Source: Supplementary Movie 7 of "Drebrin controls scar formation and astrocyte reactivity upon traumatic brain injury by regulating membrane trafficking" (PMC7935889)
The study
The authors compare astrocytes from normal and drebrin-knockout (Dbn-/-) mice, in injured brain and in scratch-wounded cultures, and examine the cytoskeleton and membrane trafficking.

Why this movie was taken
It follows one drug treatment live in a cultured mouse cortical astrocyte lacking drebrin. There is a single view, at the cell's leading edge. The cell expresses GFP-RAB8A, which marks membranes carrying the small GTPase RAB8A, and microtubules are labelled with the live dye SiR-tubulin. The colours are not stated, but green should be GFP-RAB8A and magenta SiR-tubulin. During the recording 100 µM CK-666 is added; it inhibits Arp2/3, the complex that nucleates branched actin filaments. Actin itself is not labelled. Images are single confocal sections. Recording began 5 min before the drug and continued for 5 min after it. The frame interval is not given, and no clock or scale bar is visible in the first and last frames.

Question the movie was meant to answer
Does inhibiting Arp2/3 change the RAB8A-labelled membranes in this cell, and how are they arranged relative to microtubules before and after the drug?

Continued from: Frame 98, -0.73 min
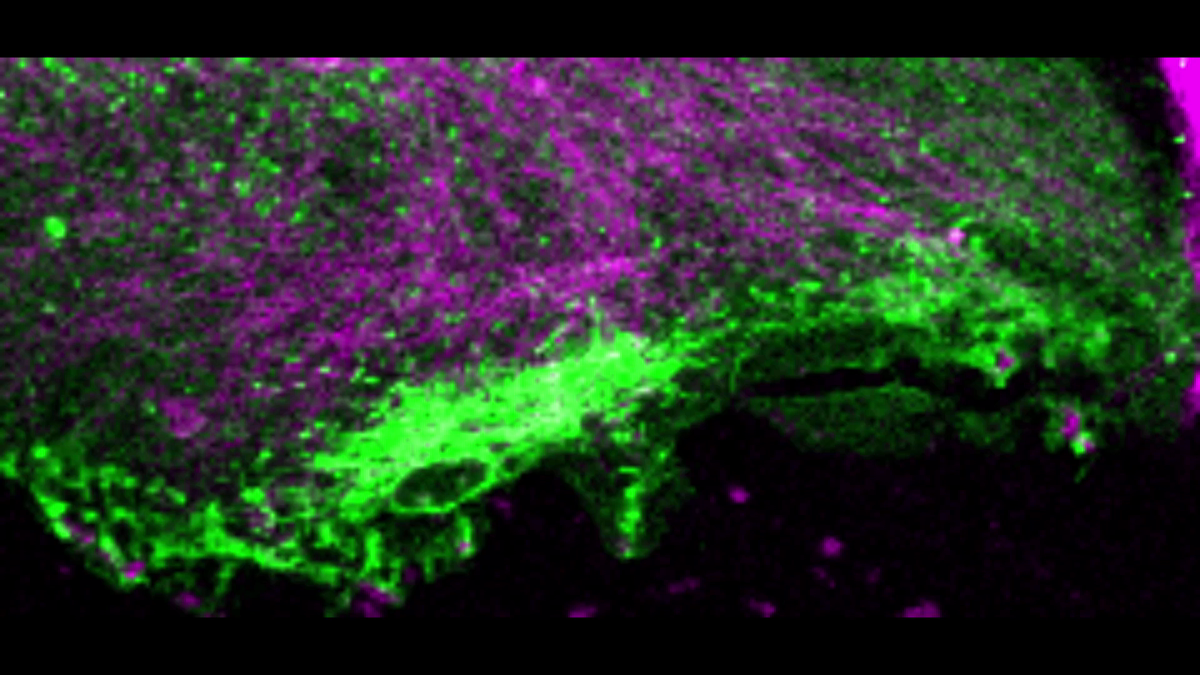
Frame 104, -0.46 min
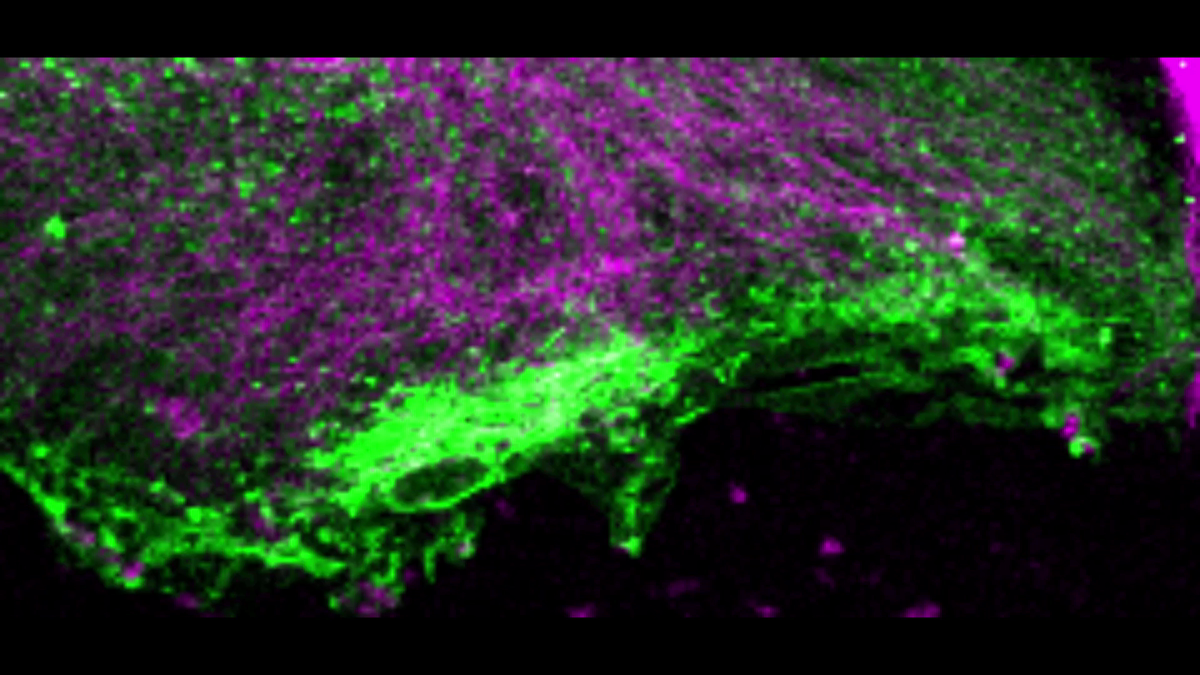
The astrocyte now joins the detached sheet to its own margin, which supports a ruffle arching over the bay and makes a neighbouring cell less likely. In one step the slit narrows to short, lens-shaped gaps, while the sheet's outer border moves inward and straightens toward the far attachment. Thin, roughly parallel RAB8A lines edge the gaps, as expected for folded membrane seen edge-on, though tubules could look similar. The remaining gaps may be medium trapped under the fold, an early step toward macropinosomes, but one section cannot show sealing.

Behind the fold, the looser cluster becomes brighter and more continuous toward the far attachment. Either RAB8A carriers gathered there or membrane folded into the section. Lamella around the notch tip narrows to a thin RAB8A-edged flank, so retraction proceeds beside the fold. The spikes on the mass are less distinct, replaced by short or hooked profiles near its end, so these probable tubules are short-lived. The mass and oval persist, and CK-666 is still absent.

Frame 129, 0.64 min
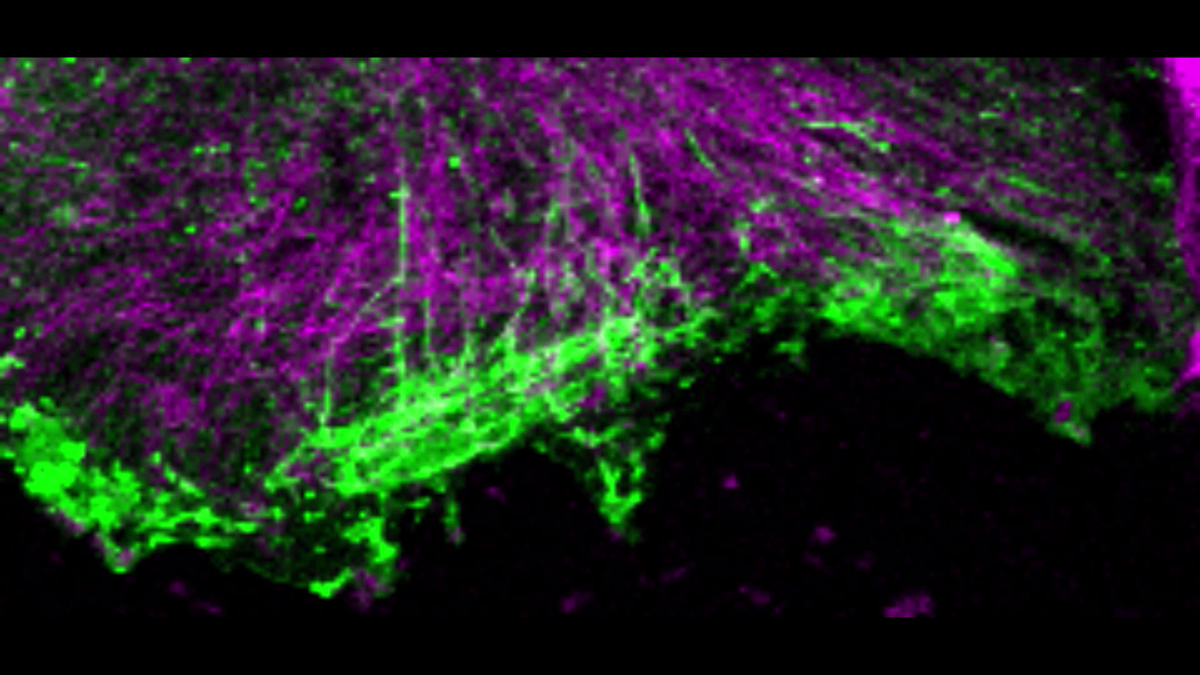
By the first image after CK-666, the astrocyte has drawn much of its RAB8A membrane into long tubules; the cut hides how long this took. Several thin, nearly straight RAB8A profiles run from the mass deep into the microtubule array, with shorter ones deep to the looser cluster. They far exceed the short spikes of the baseline and follow the local microtubule direction better than chance. The mass itself opens into lengthwise strands, which supports packed tubules or folds.

In other cells, endosomes that lose branched actin often tubulate because motors keep pulling while scission is impaired (PMC8047104). In macrophages, unclosed ruffle cups can also turn into RAB10 tubules that RAB8A can share (PMC8203412), so collapsing ruffles are another possible source.

The edge loses the folded sheet over the bay, leaving a smooth, retracted margin, as expected if ruffling fails. The long-lived oval has gone, and RAB8A clumps brighten on the mass's far flank. Just behind the mass, microtubules now run mostly toward the margin instead of obliquely, and a few enter the notch process. Diffuse RAB8A signal falls about threefold, microtubule signal only slightly, and the view shifts. A focus change may explain part of this, but is unlikely to create such long profiles.

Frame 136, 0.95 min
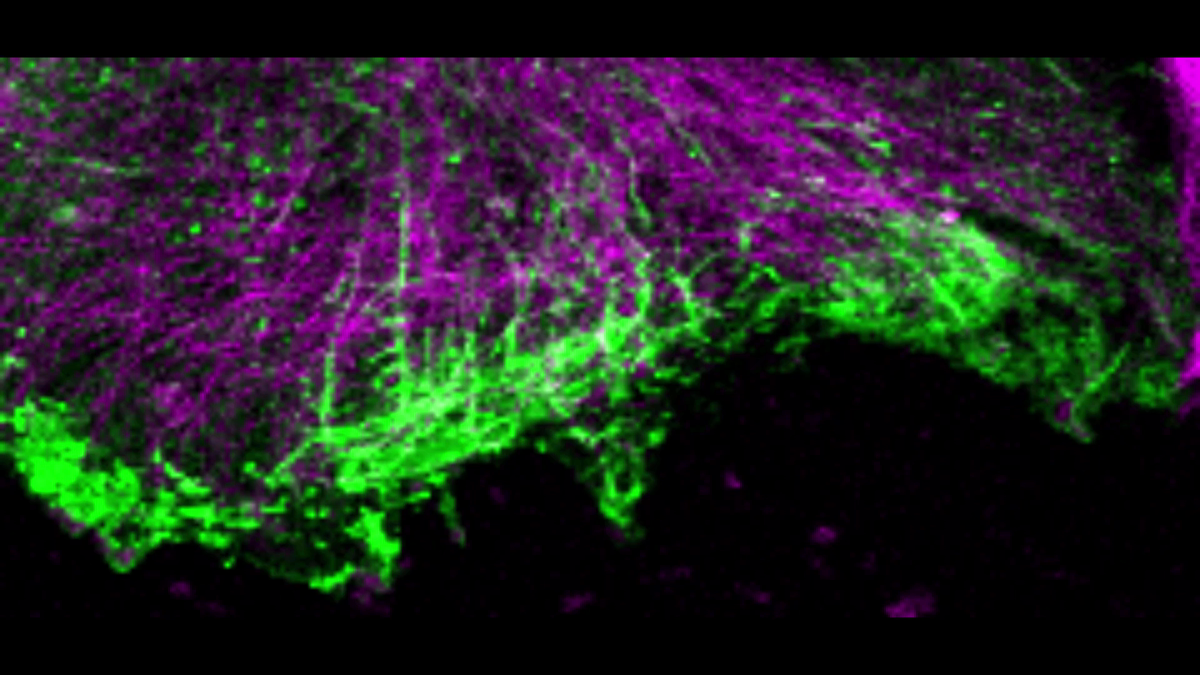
The RAB8A membranes keep tubulating while the leading edge stays almost still. A comb of short, roughly parallel profiles now rises from the mass along the microtubules behind it, and the looped membranes at its end give way to straighter, branching ones. Thin RAB8A lines also appear within the looser cluster and near its far attachment, so the response is not confined to the mass.

One long tubule keeps its course. Its neighbour, which had bent across to meet it, now looks brighter and follows a straighter path from about the same base. A motor pulling it along another microtubule could cause this, although one tubule may have replaced another. The persistent bases suggest that tubules are being drawn from the mass without detaching, consistent with impaired scission but not proof of it.

The margin shows no new lamella or fold, unlike most updates before CK-666, which strengthens the case that Arp2/3 powered the ruffling. Microtubules just behind the mass keep the margin-directed layout they had in the first post-drug image, so the new comb forms without further visible reorganisation of the array.

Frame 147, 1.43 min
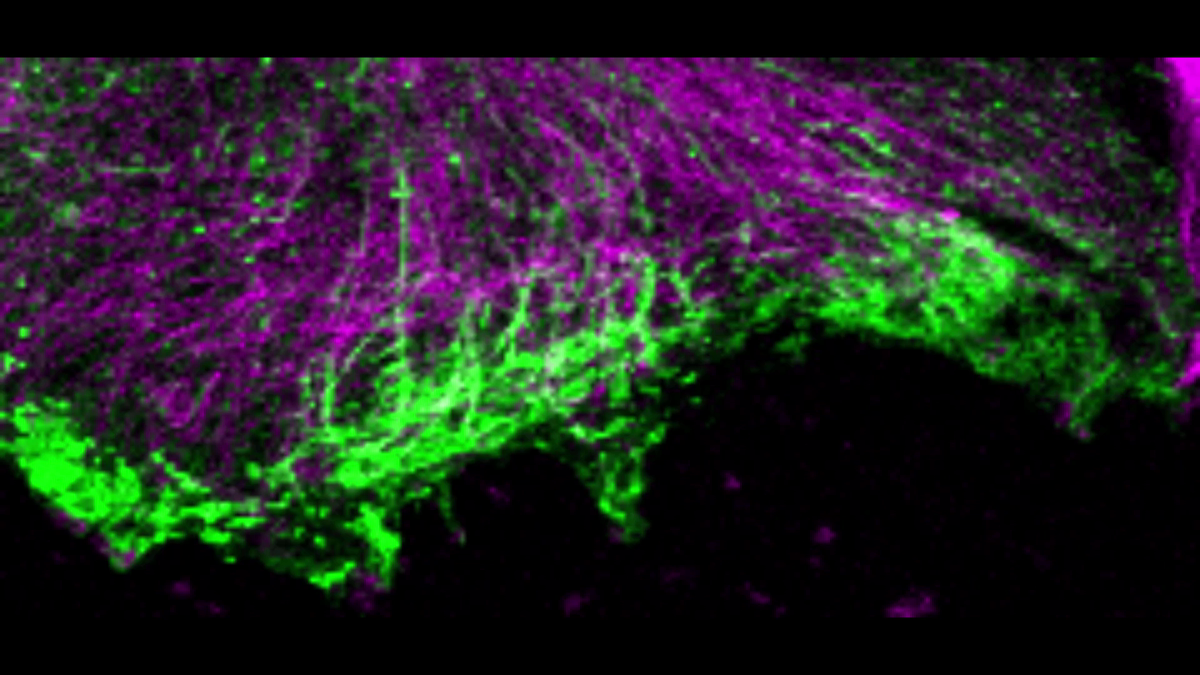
The RAB8A tubules are still being remodelled under CK-666, and the gain is now mainly in longer, branched tubules rather than in more of them. In a single update, the comb of short profiles gives way to fewer, thicker and often curved ones reaching farther from the mass into the microtubule array, including a forked one and tall profiles at the mass's end. Motors may be extending some while neighbours fuse, collapse back or leave the section; one step cannot separate these.

The longest tubule keeps its course and connection to the mass, whereas its neighbour becomes fainter and less continuous, with curved profiles near its base. Impaired scission could prolong attachment, but individual tubules clearly still turn over. Linear profiles in the looser cluster blur, so tubulation there looks less sustained, or slightly out of focus.

The edge shows no new lamella or fold, and the microtubules keep their overall layout: membrane remodelling continues while protrusion remains suppressed.

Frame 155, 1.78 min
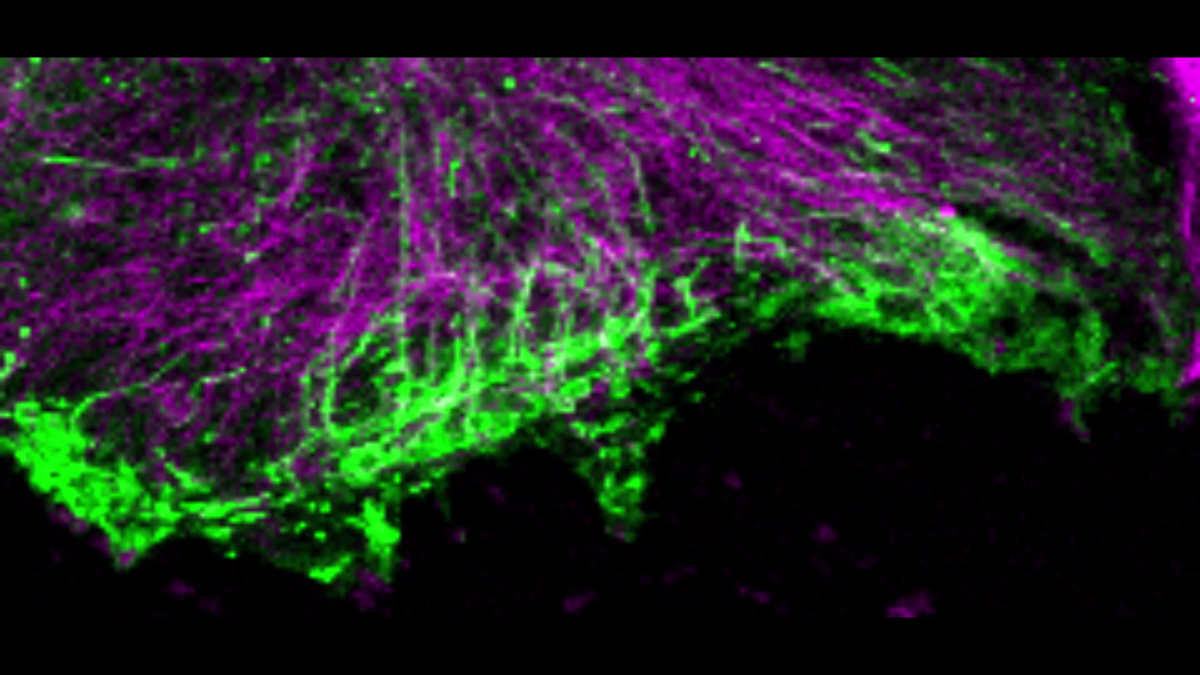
The tubulation now spreads along the edge: RAB8A membranes well away from the main mass also form tubules under CK-666. A long, thin, curved tubule runs from the clump on the mass's far flank into the microtubule array, where only puncta lay before. Between the mass and the looser cluster, angular, ladder-like profiles appear, and the cluster resolves into branching strands, so the blurring there was brief. Losing branched actin probably affects membranes throughout this margin. The curved and cross-linked shapes suggest that tubules follow crossing microtubules, or fuse or touch, which one section cannot separate.

At the mass, a tubule now arches over a dark gap. The longest tubule becomes paler and less distinct while its neighbour is more continuous, so individual tubules keep turning over or shifting in focus. The edge adds no lamella, and a thin process beneath the mass shortens and fades, so retraction continues without visible protrusion.

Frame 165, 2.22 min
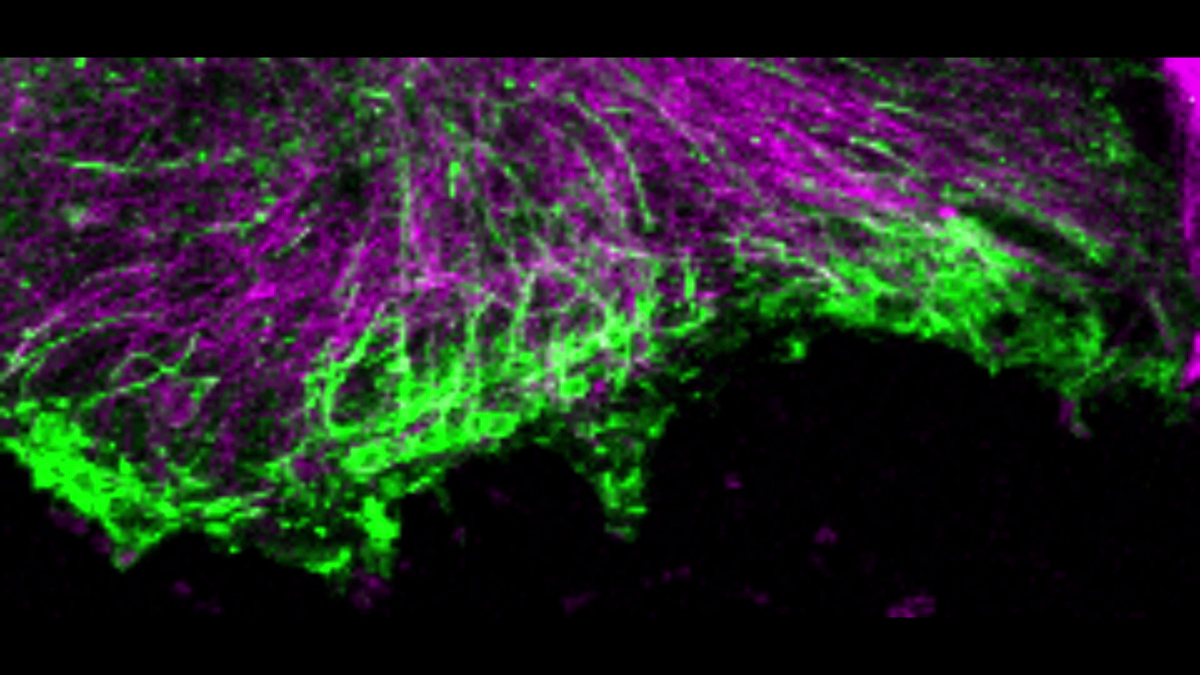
Under CK-666, the astrocyte extends its RAB8A tubules most strongly at the mass's far flank, where they now bend and cross. The curved tubule there loses its hooked base and gains a looping arm and an upturned end that meet at a node, through branching, fusion or simple overlap. Beside it, long curved RAB8A profiles newly sweep deeper into the cell, parallel to arched microtubules. These microtubules already had this direction in the first post-drug images, so the shared curvature supports tubules extending along existing tracks rather than bending the array.

At the mass, the tubule over the dark gap now outlines it as a loop, while its longest straight tubules become fainter. A curved tubule deep among the microtubules becomes brighter and more continuous, and the ladder-like profiles near the looser cluster give way to short upright ones. Tubulation thus persists as individual tubules turn over. The margin adds no lamella, consistent with continued Arp2/3 inhibition.

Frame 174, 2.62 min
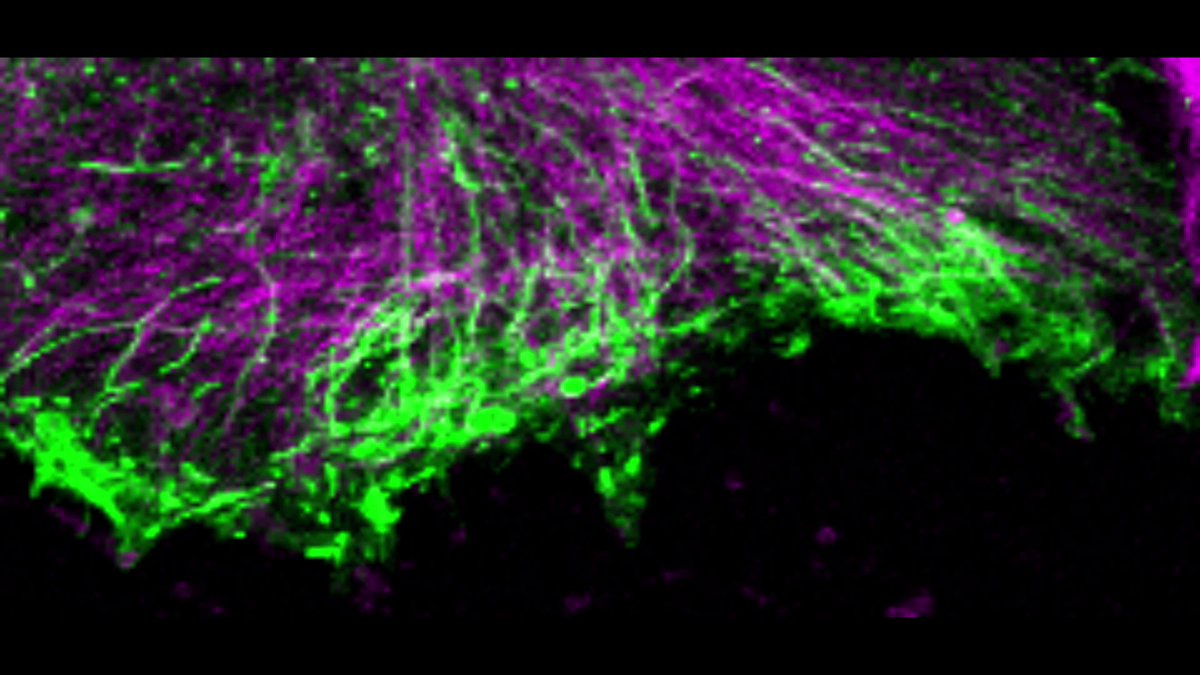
The astrocyte keeps drawing RAB8A membranes into tubules, and tubulation now clearly involves the looser cluster: several parallel RAB8A profiles fan from it into the cell along microtubules converging there. This supports microtubule-guided extension across the margin rather than only at the main mass.

At the far flank, the looping arms first separate into straighter tubules, so their node was an overlap or a short-lived junction. A straight tubule also appears between this clump and the mass, parallel to microtubules. By the next update it has gone, and a longer, wavy one lies deeper, its lower end fading short of the edge. Motor transport after detachment would explain this, but so would a replacement tubule or one leaving the section; if it did detach, scission is not fully blocked.

Within the mass, two rounded RAB8A bodies become more compact and brighter, perhaps tubules collapsing or vesicles fusing. The margin still adds no lamella, consistent with continued Arp2/3 inhibition.

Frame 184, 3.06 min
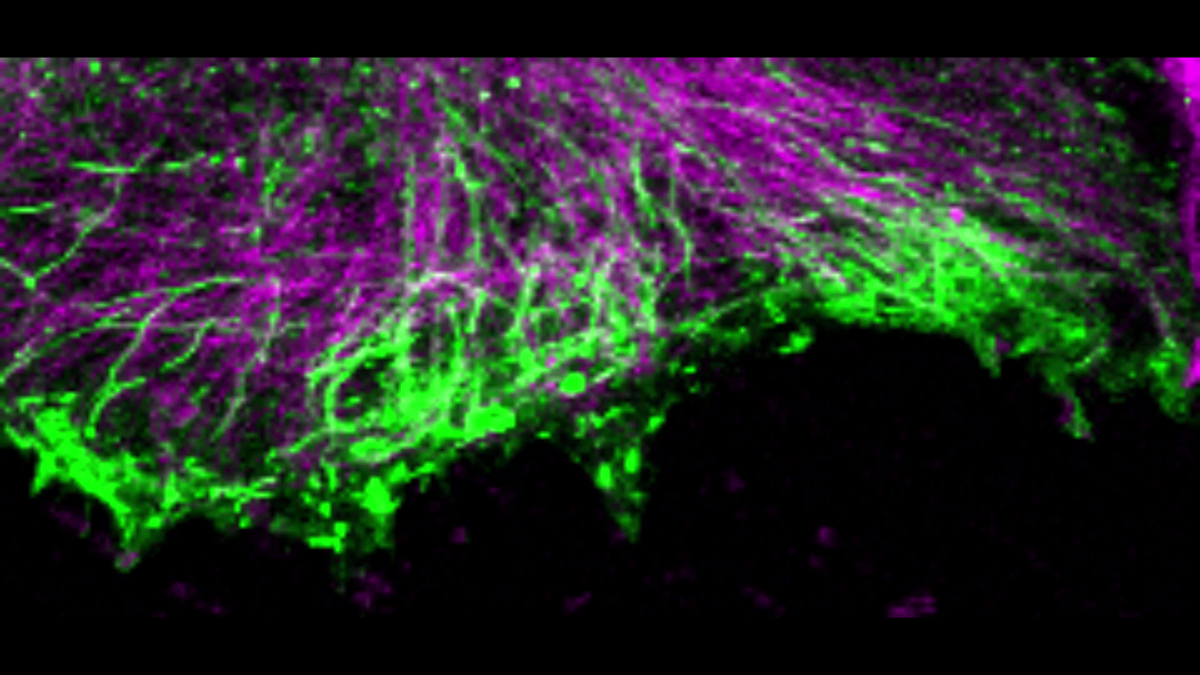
Under CK-666, the astrocyte's RAB8A tubules now lengthen and join into a network at the far flank. The curved tubule's upper arm extends deeper into the cell until it meets the wavy tubule, which has lost the stretch beyond that point, so together they form one arch. Fusion would explain this, but two tubules crossing at the same microtubule would look alike. A thin, nearly straight profile now crosses several tubules, consistent with transport along intersecting microtubules. Deeper still, a forked tubule replaces a short curved one and puncta.

Elsewhere membranes shorten. A long deep tubule becomes shorter and beaded with puncta in line beyond it, and the RAB8A strand along the margin breaks into pieces. Some scission probably continues without Arp2/3, though focus could contribute. In the looser cluster, the fan merges into a denser meshwork. A new arch borders a second gap in the mass. The margin adds no lamella, and at the far flank it has pulled back from the debris it had abutted since the drug, leaving short spikes that are probably retraction fibres. Lost protrusion thus leaves slow net retraction there.

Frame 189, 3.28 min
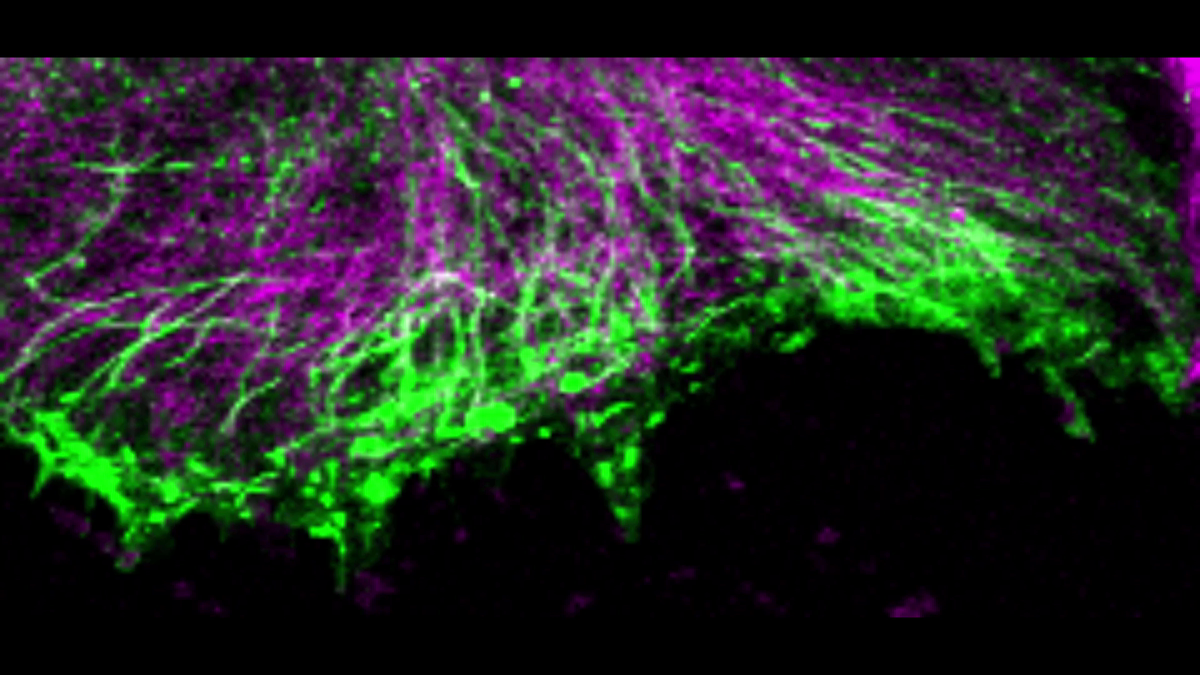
Under CK-666, the astrocyte's RAB8A tubules keep regrouping along microtubules rather than settling into a stable network. At the far flank, the arch between the curved and wavy tubules opens, so that junction was probably a crossing or brief contact rather than lasting fusion. The curved tubule also loses its rounded lower end beside the clump, and two straighter tubules now lie where it ran, converging deeper in the cell. Detachment and motor transport could explain this, as could replacement or focus; if it detached, some scission persists without Arp2/3. The wavy tubule gains a fork near its lower end, by branching or overlap.

In the looser cluster, the meshwork separates into parallel RAB8A profiles aligned with microtubules, while a bright band stays along the margin. Long tubules also become clearer between cluster and mass, strengthening the case for microtubule guidance. The mass's loop thins. The far flank keeps retracting and a thin RAB8A-positive spike, probably a retraction fibre, becomes clearer. Just below the mass, a very faint rounded outline may be the first new bulge of the edge since the drug.

